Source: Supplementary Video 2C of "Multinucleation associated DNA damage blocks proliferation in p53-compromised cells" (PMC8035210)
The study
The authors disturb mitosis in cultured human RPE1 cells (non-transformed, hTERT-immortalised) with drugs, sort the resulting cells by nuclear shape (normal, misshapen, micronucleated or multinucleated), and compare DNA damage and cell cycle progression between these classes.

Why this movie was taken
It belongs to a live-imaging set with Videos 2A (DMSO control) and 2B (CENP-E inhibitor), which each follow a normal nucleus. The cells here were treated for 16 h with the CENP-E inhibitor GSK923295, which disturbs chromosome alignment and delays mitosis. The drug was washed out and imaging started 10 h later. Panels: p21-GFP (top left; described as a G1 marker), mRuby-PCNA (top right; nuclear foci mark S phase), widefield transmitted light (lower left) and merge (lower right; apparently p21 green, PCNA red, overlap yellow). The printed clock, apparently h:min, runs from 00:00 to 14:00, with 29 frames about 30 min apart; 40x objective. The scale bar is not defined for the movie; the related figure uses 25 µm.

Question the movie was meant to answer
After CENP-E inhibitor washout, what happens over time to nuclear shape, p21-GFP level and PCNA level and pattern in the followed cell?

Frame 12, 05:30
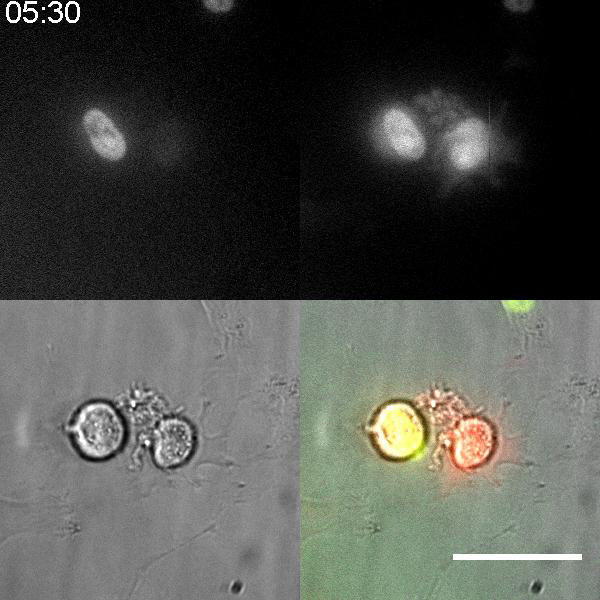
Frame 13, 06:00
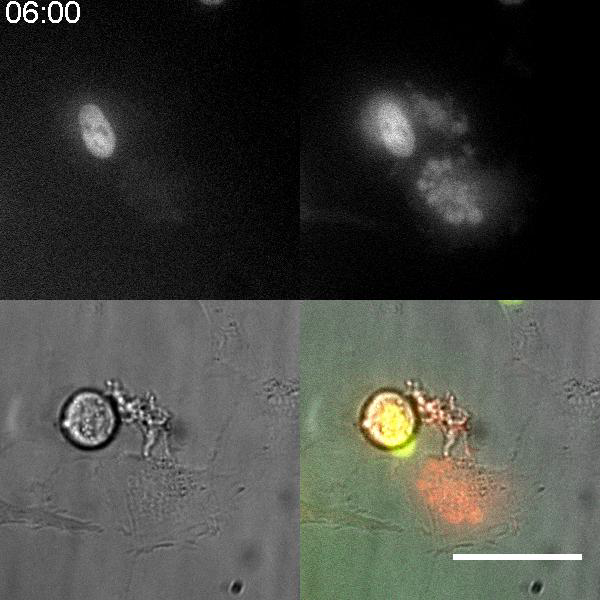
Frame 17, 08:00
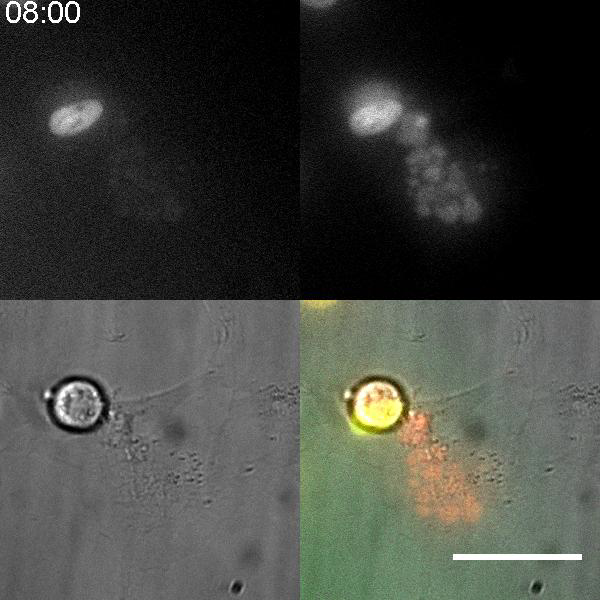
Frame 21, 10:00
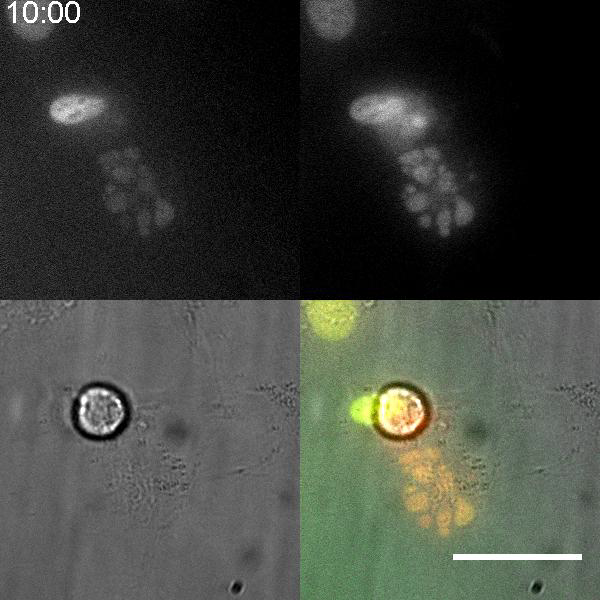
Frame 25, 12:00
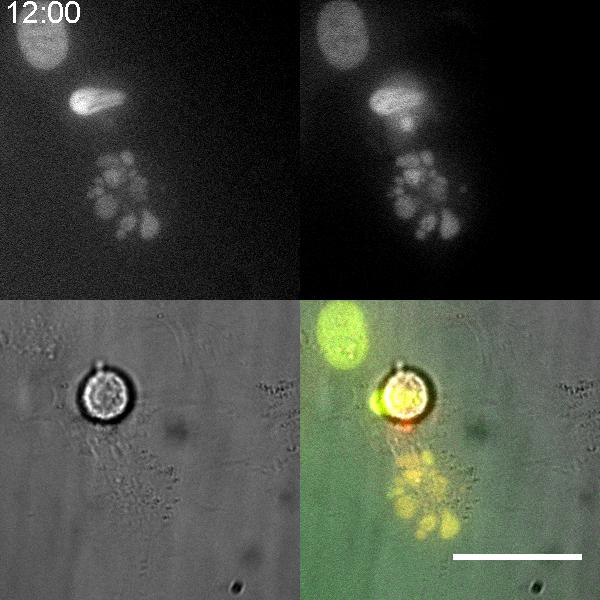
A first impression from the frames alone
A shed cell fragment keeps PCNA but excludes later p21, like a compartment sealed before p21 was made. Seen: the bubbling lobe at 05:30 becomes vesicles, then balls at 07:00, then a compact PCNA-bright spot that stays beside the cluster to 14:00. It gains little or no p21-GFP while the lobes, and even a small detached body, fill with it. Known: after mitotic exit PCNA is imported into nuclei, so PCNA in open cytoplasm should drain into the lobes. Inference: the remnant is probably cut off from the cytoplasm, either as a pinched-off cytoplast, as a micronucleus that sealed early and cannot import, or as the cell's own fragment taken back up by engulfment. In the last case acid could also quench GFP while the red protein survives, so missing GFP would not prove missing p21. A mitotic cell that sheds and then re-engulfs part of itself during failed exit would be unusual.

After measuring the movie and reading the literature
Shed cell fragment stays low in p21
In the single event seen, a drug-delayed cell leaving mitosis blebbed off a piece that shrank to a spot 2-3 micrometres wide, which kept PCNA but stayed low in p21 for seven hours while the cell's own nuclear pieces filled with p21, as expected, though not tested, of a fragment cut off from the cell.

The tests that would prove isolation (membrane marker, DNA dye, photobleaching) cannot be run on this movie, and everything below rests on one event.

After drug-induced mitotic delay, the followed RPE1 cell tries to divide and fails. At 05:00 it elongates; at 05:30 one end is a cluster of PCNA-filled vesicles beside a compact body; at 06:00 the compact body has respread with a many-lobed nucleus, leaving the vesicle chain behind. The chain rounds into two balls by 07:00, then one spot 2-3 um wide that is still there at 14:00.

The first reader's observation holds in 1 of 1 remnant. Central PCNA brightness shows no trend from 07:00 to 14:00 (43-72, 56 at both ends), though the spot shrinks, so total PCNA may fall. Its p21/PCNA ratio is 0.08-0.19 at 07:00-07:30 and 0.18-0.22 in the three cleanest last frames. The lobes meanwhile climb from 0.17 to 1.11, and a dimmer, smaller detached body reaches 0.91. Regression agrees. The small body rules out size or weak signal as the cause.

p21 in the remnant is low, not absent. Its ratio lies in or slightly above the range of the parent in mitosis (0.11 in the cleanest frames, up to 0.19 with possible haze), and bleed-through is about zero. Against strict isolation, the ratio is lower at 07:00 (0.07-0.08) than at the end (about 0.2), so haze or a small p21 gain is possible. Most p21 made later was nevertheless not found there.

That fits a pinched-off piece of cytoplasm, and acid quenching of GFP is unnecessary, though not disproved. The seal is inferred. A micronucleus is less likely given the visible bleb origin. Re-engulfment is not shown: no uptake is seen, and step-by-step motion does not follow the lobes (-0.20, -0.56) and only weakly the neighbouring nucleus (+0.44 in x).

None of the 4 other movies opened shows it. Each of 2A and 2B has one usable exit, neither multinucleating; the 53BP1 movies lack the reporters. No claim beyond this cell is justified.

The paper describes nuclear compartments only, and late crops of Fig. 4 leave the remnant out. Blebbing at faulty mitotic exit is known (PMC4444126), as are large anucleate vesicles (PMC11906356). What remains new is the protein content of one such piece over time, which behaves as detached cytoplasm should: a real, modestly interesting case of a known kind.

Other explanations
1. Micronucleus with defective import (about 12%). For: size, roundness; the paper reports unequal compartments; it need not be sealed from cytoplasm. Against: it condenses from refractile vesicles seen outside the spread cell; the small body fills normally. No DNA marker, so untested.
2. Fragment taken up by its own cell or by a neighbour, with or without acid loss of GFP (about 13%). For: refractility fades, it compacts, granules surround it at frames 27-28; x-steps correlate weakly (+0.44) with the p21-bright neighbour. Against: no engulfment seen; GFP is still detectable at frames 27-29. Partial quenching offsetting p21 gain is not excluded.
3. Apoptotic or autofluorescent debris (about 7%). For: looks like a bleb cluster. Against: continuity with the PCNA-positive lobe; the parent survives to 14:00. Autofluorescence could supply part of the faint green.
4. Optical or display artefact (about 3%). Against: same-frame controls and nulls. Haze does limit the exact ratio.
5. Fragment of the left round cell: unlikely; the left cell keeps its outline while the right one elongates and loses the lobe.

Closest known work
Nearest opened: PMC4444126 (in part): HeLa cells in alternating electric fields bleb at metaphase exit, with furrow regression and aberrant exit; septin/anillin loss gives similar blebbing. Same: blebbing with failed exit. New here: what a shed piece contains over the next hours, in one event.
PMC11906356 (opened in part): cells release anucleate vesicles up to 20 um (blebbisomes) by retraction, not from blebs. Same: micrometre-scale cell-derived body. Different: origin, size, no link to failed mitotic exit in the passages read.
PMC6051344 (opened in part): RPE-1 micronuclei followed with PCNA-mCherry; import defects proposed. Bears on the micronucleus rival; not a shed fragment.
PMC6639393, PMC7994562 (abstracts only): midbody remnants persist and can be engulfed; a defined midbody rather than a bleb cluster.
PMC10875028 (abstract only): cytoplasmic fragments pinch off aneuploid embryos; different system.
No hit followed PCNA and p21 in a fragment shed at aberrant exit; title/abstract search of open papers only.

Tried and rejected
Variable-width Gaussian fits: width hit its limit in neighbouring haze; they gave G/R 0.16-0.37, still far below late lobes. Parent ratio at frame 11: merged with the p21-bright neighbour, discarded. PCNA mass balance: boxes contaminated, so the fraction shed and total PCNA loss are unknown. Co-movement test: does not support the remnant moving with the lobes. A strictly frozen ratio, stated in my first draft: weakened, because frame 15 is lower than frames 27-29 and the cleanest mitotic value is 0.11.

